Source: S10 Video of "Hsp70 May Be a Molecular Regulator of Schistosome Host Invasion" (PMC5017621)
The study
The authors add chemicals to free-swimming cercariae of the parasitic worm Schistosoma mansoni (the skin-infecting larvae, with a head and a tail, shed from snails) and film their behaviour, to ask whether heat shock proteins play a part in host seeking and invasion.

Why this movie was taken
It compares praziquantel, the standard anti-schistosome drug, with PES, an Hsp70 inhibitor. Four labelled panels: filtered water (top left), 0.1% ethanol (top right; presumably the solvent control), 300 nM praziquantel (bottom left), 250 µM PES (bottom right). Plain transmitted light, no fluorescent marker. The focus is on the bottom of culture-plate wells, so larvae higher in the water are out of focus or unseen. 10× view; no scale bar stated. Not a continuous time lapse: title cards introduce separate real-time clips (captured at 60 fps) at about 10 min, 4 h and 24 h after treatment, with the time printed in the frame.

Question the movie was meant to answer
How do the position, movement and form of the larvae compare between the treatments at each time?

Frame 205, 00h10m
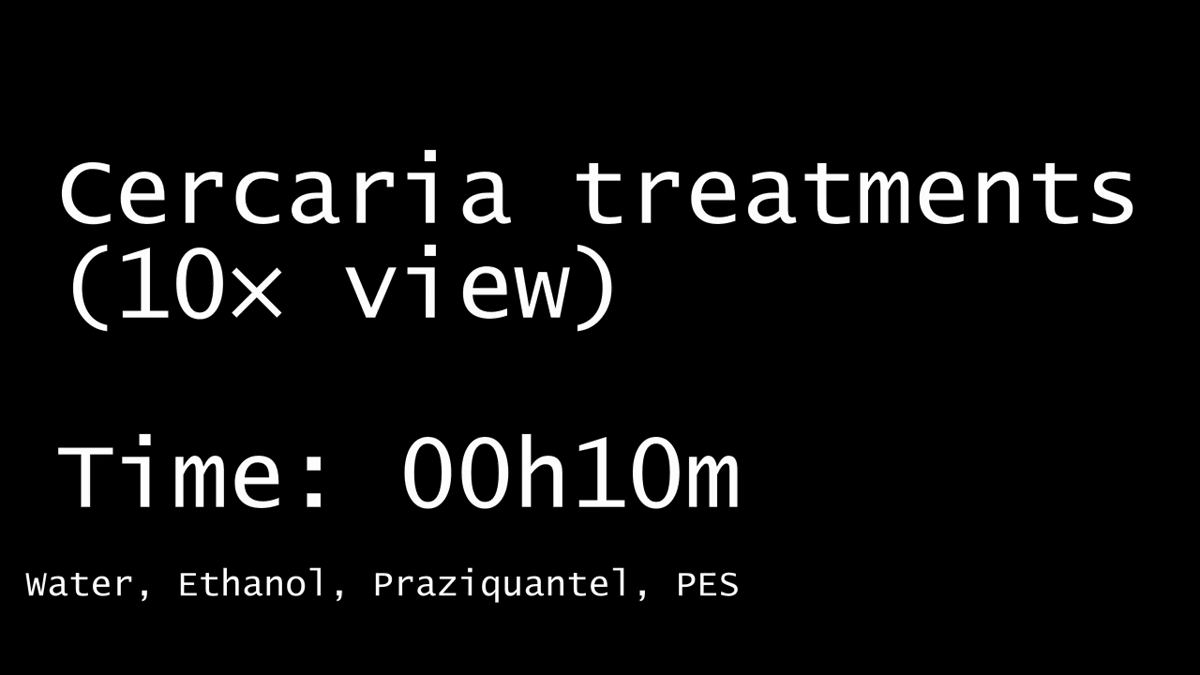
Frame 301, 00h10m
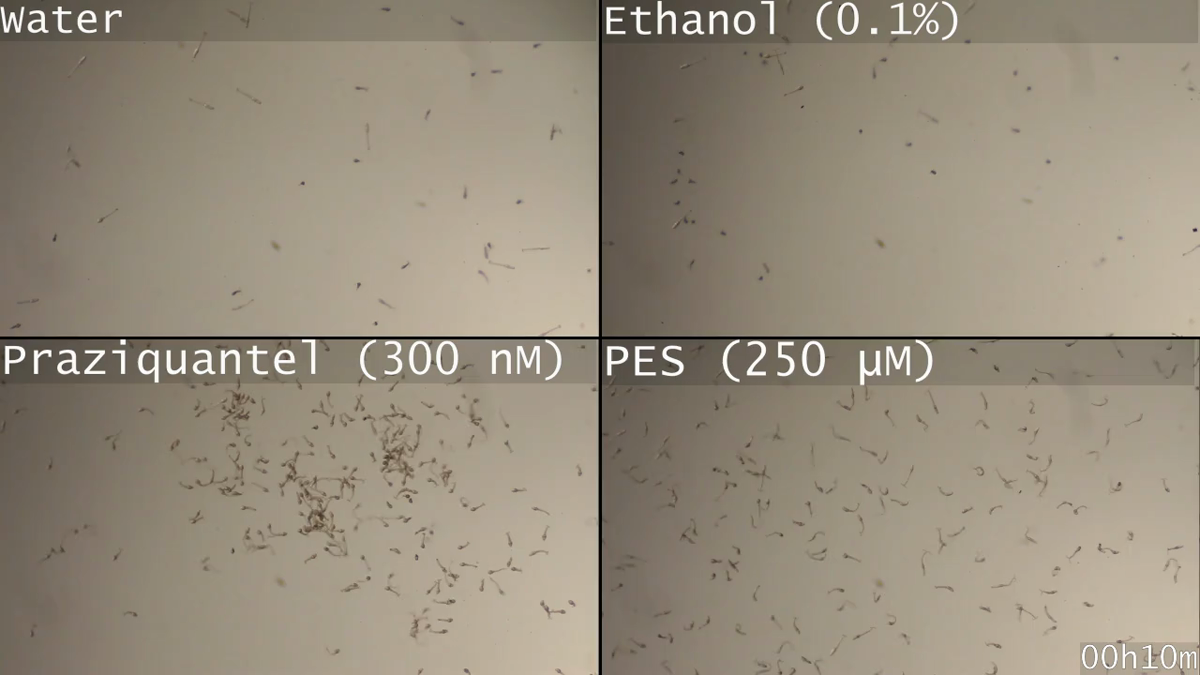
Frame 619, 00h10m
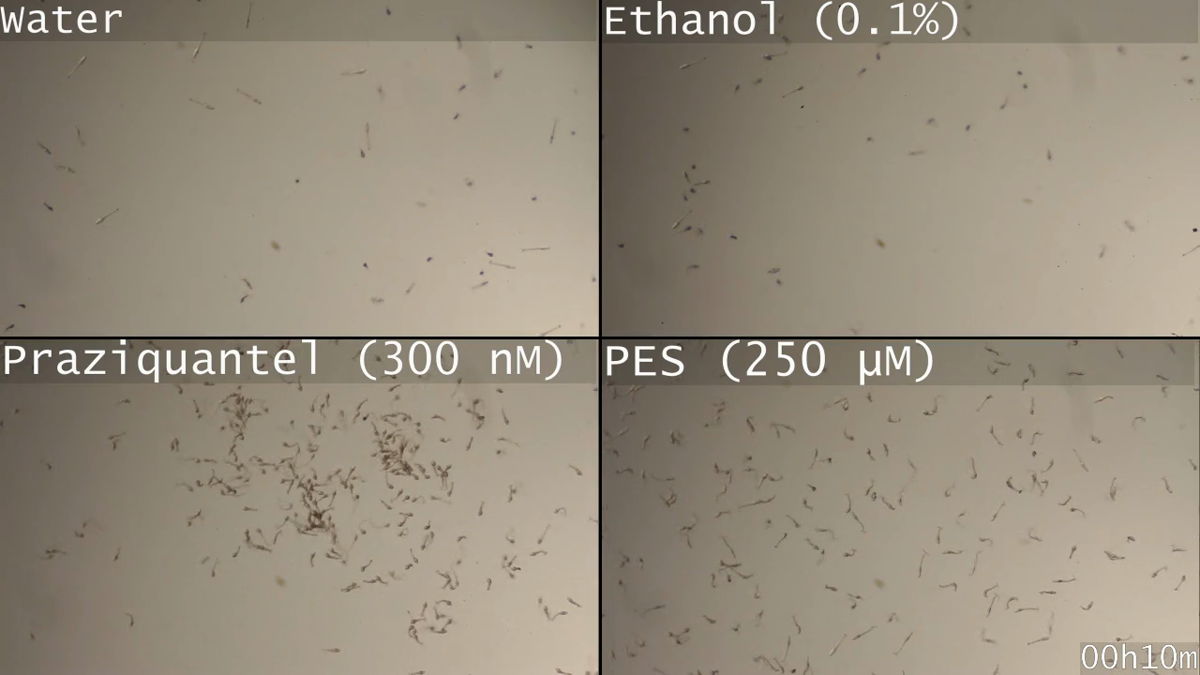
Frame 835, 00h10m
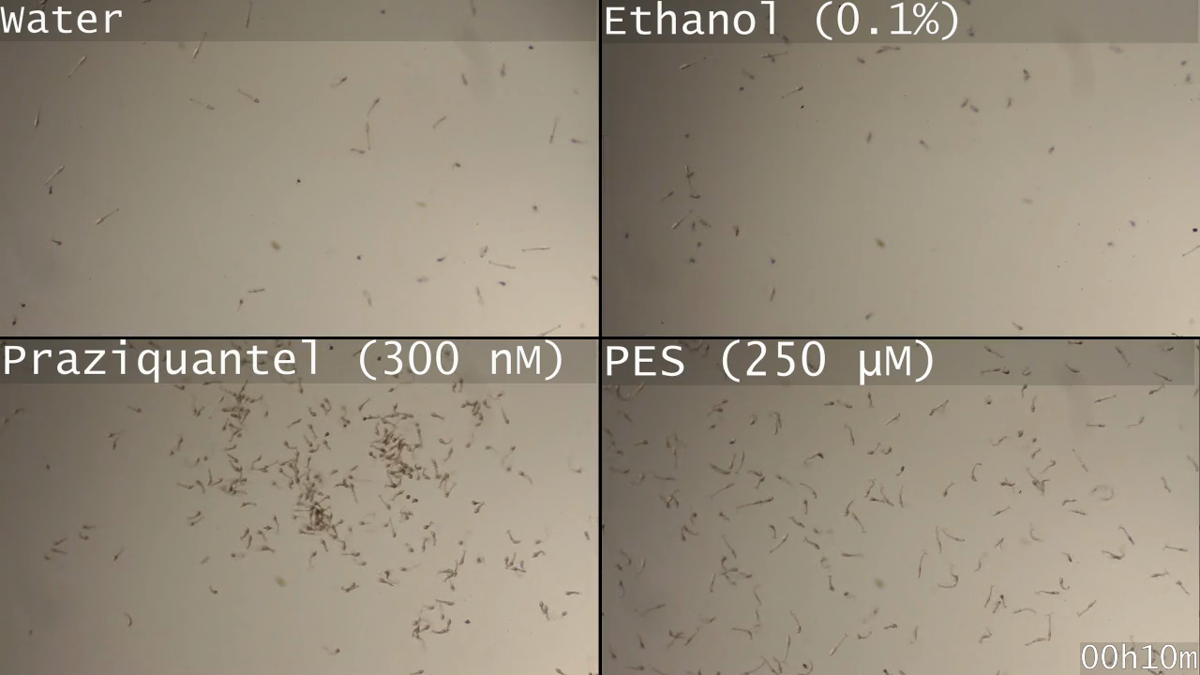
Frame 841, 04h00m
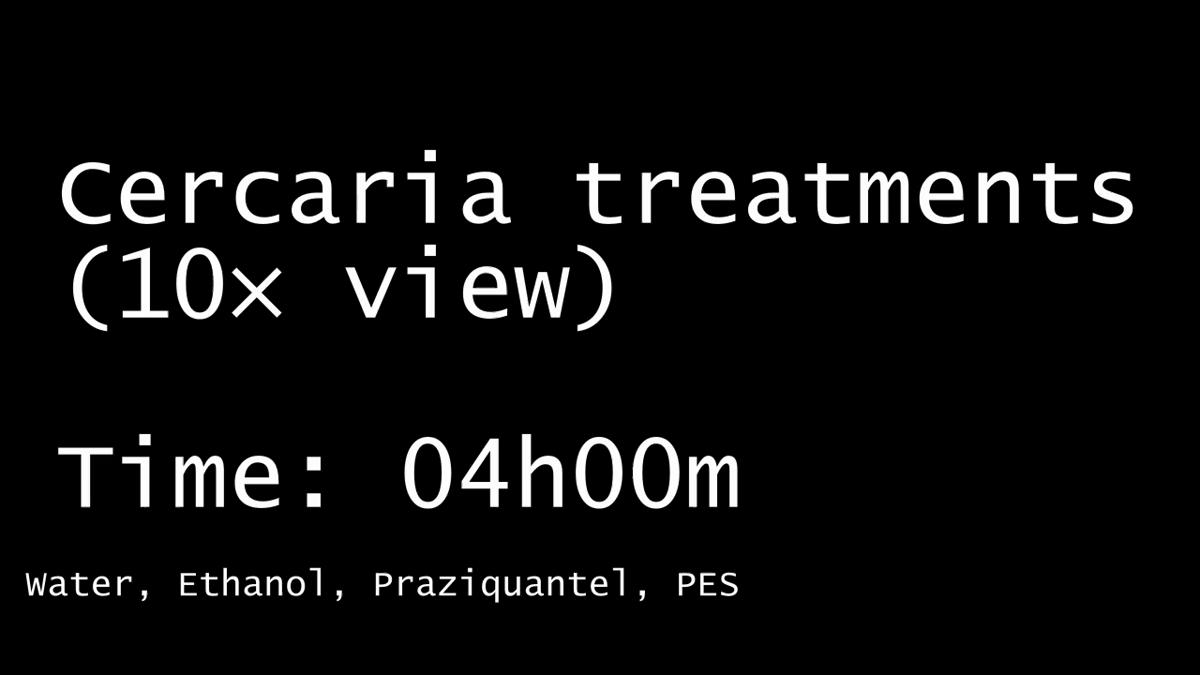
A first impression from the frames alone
PES alters posture and depth within 10 minutes, hours before stillness. Seen: at 10 min PES larvae lie on the bottom in much greater numbers than control larvae, spread out, switching between bent and straight postures, one tracing a tight loop. Inference: gradual loss of protein folding seems slow for this; a direct effect on signalling, membranes, energy supply or an off-target protein is more likely. Because muscle still works, the first failure appears to be in coordination or power.

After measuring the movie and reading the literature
PES makes cercariae settle and curl within minutes
Ten minutes after the chemical PES was added, many more schistosome larvae lay on the bottom of the dish than in controls, bending back and forth and still active; the authors already report this early settling, and why it happens was not tested.

Swimming cercariae hang in the water, so a view focused on the bottom shows few. At 10 min in S10 the PES panel holds 128 objects against 38 in water and 34 in ethanol. These larvae are active: displacement over 1 s is 33% (controls 21 and 28%) and over 5 s 58% (54 and 68%), so about that of controls. Isolated larvae flip between bent and straight 211 times in 354 larva-seconds, against 1 in 94 and 1 in 28. The one 'tight loop' is a larva curling to a ring and back the other way. By 4 h PES larvae are still. The observation holds for this well, except the loop as a path.

Repeats are mixed. Early settling with PES alone recurs in 3 of 5 movies (S3, S4, S8) and is missing at 10 min in S2 and S9, which fill later. S4 supplies the DMSO control and doses: 71, 45, 132, 217 at 2 min; 49, 124, 228, 204 at 10 min. More bending is measured in S4 at 150-250 uM and in S9, seen by eye in S3, and weak in S2. At 50 uM larvae settle without added bending. Neither refuting test the first reader named succeeds: DMSO does not reproduce it, and unequal loading would not explain the 50 uM panel rising with time, though no movie counts whole wells.

Cause is untested. Larvae in skin lipid or linoleic acid curl and writhe similarly by eye, and PES larvae later clump and lose tails, so I favour an invasion-like state over a first failure of coordination or power, at about 60%. Praziquantel speaks against certainty: it gives settled, bending larvae too with little tail loss. The reader's doubt about slow folding loss is fair but misses the paper's model, release of a signalling client by Hsp70. Whether Hsp70 is the target is open: two other Hsp70 inhibitors did nothing and PES reacts with thiols.

The source paper states the early settling, the dose dependence and the control, and Fig 2J shows curled larvae at 3 min. What remains is small: posture numbers, and one-movie hints that PES (2 min, S4) and 115-7c (10 min, S8) act sooner than the text says. Figs 1 and 4 were not viewed. This is a known result, hence the low score.

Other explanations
1. First failure of coordination or power (the reader's). For: larvae stop swimming up and are still by 4 h. Against: displacement is about that of controls and bending is frequent; but purposeless writhing would score the same. About 20%, not excluded: ATP, washout and vertical swimming unmeasured.
2. Direct nerve/muscle irritation, not invasion. For: praziquantel gives similar settling and bending and opens a TRP channel (abstract only); PES is thiol-reactive. Against: tail loss with PES but little with praziquantel. About 15%.
3. More larvae in the PES well. Against: authors say numbers were matched; in S4 the 50 uM panel rises from 45 to 124 between 2 and 10 min; in S9 PES larvae are bent with fewer in view. Larvae were not counted per well in any movie. Below 5% for all movies together, but it cannot be tested in S10 alone.
4. Solvent. S10 has ethanol, not a DMSO control. DMSO-only panels in S4, S8, S9 and S2 lack the PES pattern, though S9 DMSO has many straight larvae on the bottom and S4 DMSO is 20-29% bent. Below 5%.
5. Focus bias: only bottom larvae are counted, so depth is inferred, not measured. This limits all readings.

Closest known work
PMC5017621 (opened): nearest and the source; same early settling, dose dependence and DMSO control. Left over here: posture and movement numbers, and an onset as early as 2 min in one movie.
PMC7948744 (opened, passages): PES binds cysteines of human Hsp70 at high ratios; other targets open; protein biochemistry, not behaviour.
PMC11172192 (opened, passages): PES alters AMPK and Akt signalling in HeLa cells; not worms.
PMC6901322 (not opened; abstract): praziquantel opens a schistosome TRP channel.
PMC9495596, PMC6797223 (not opened; abstracts): other substances that alter cercarial behaviour. No other PES-on-cercariae paper appeared in my searches.

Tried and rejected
First counting script printed nothing and was rewritten. Solidity scores 50 uM at 10 min as bent (54% against DMSO 30%) where skeleton straightness does not (18% against 26%); the two disagree, and touching larvae may explain the solidity value. 40x straightness is weak: S3 water 54% bent, skin lipid/PES only 26%, against the frames; S9 Z-VAD control 47%. Loop as a path rejected. My earlier claim that PES larvae move more than controls was narrowed, since the 5 s value is below ethanol. Folder other5 was on disk but outside my five opened movies and was not used. S8's small panels and orange MKT-077 panel are poorly comparable. No calls remained for this revision, so nothing new was measured.

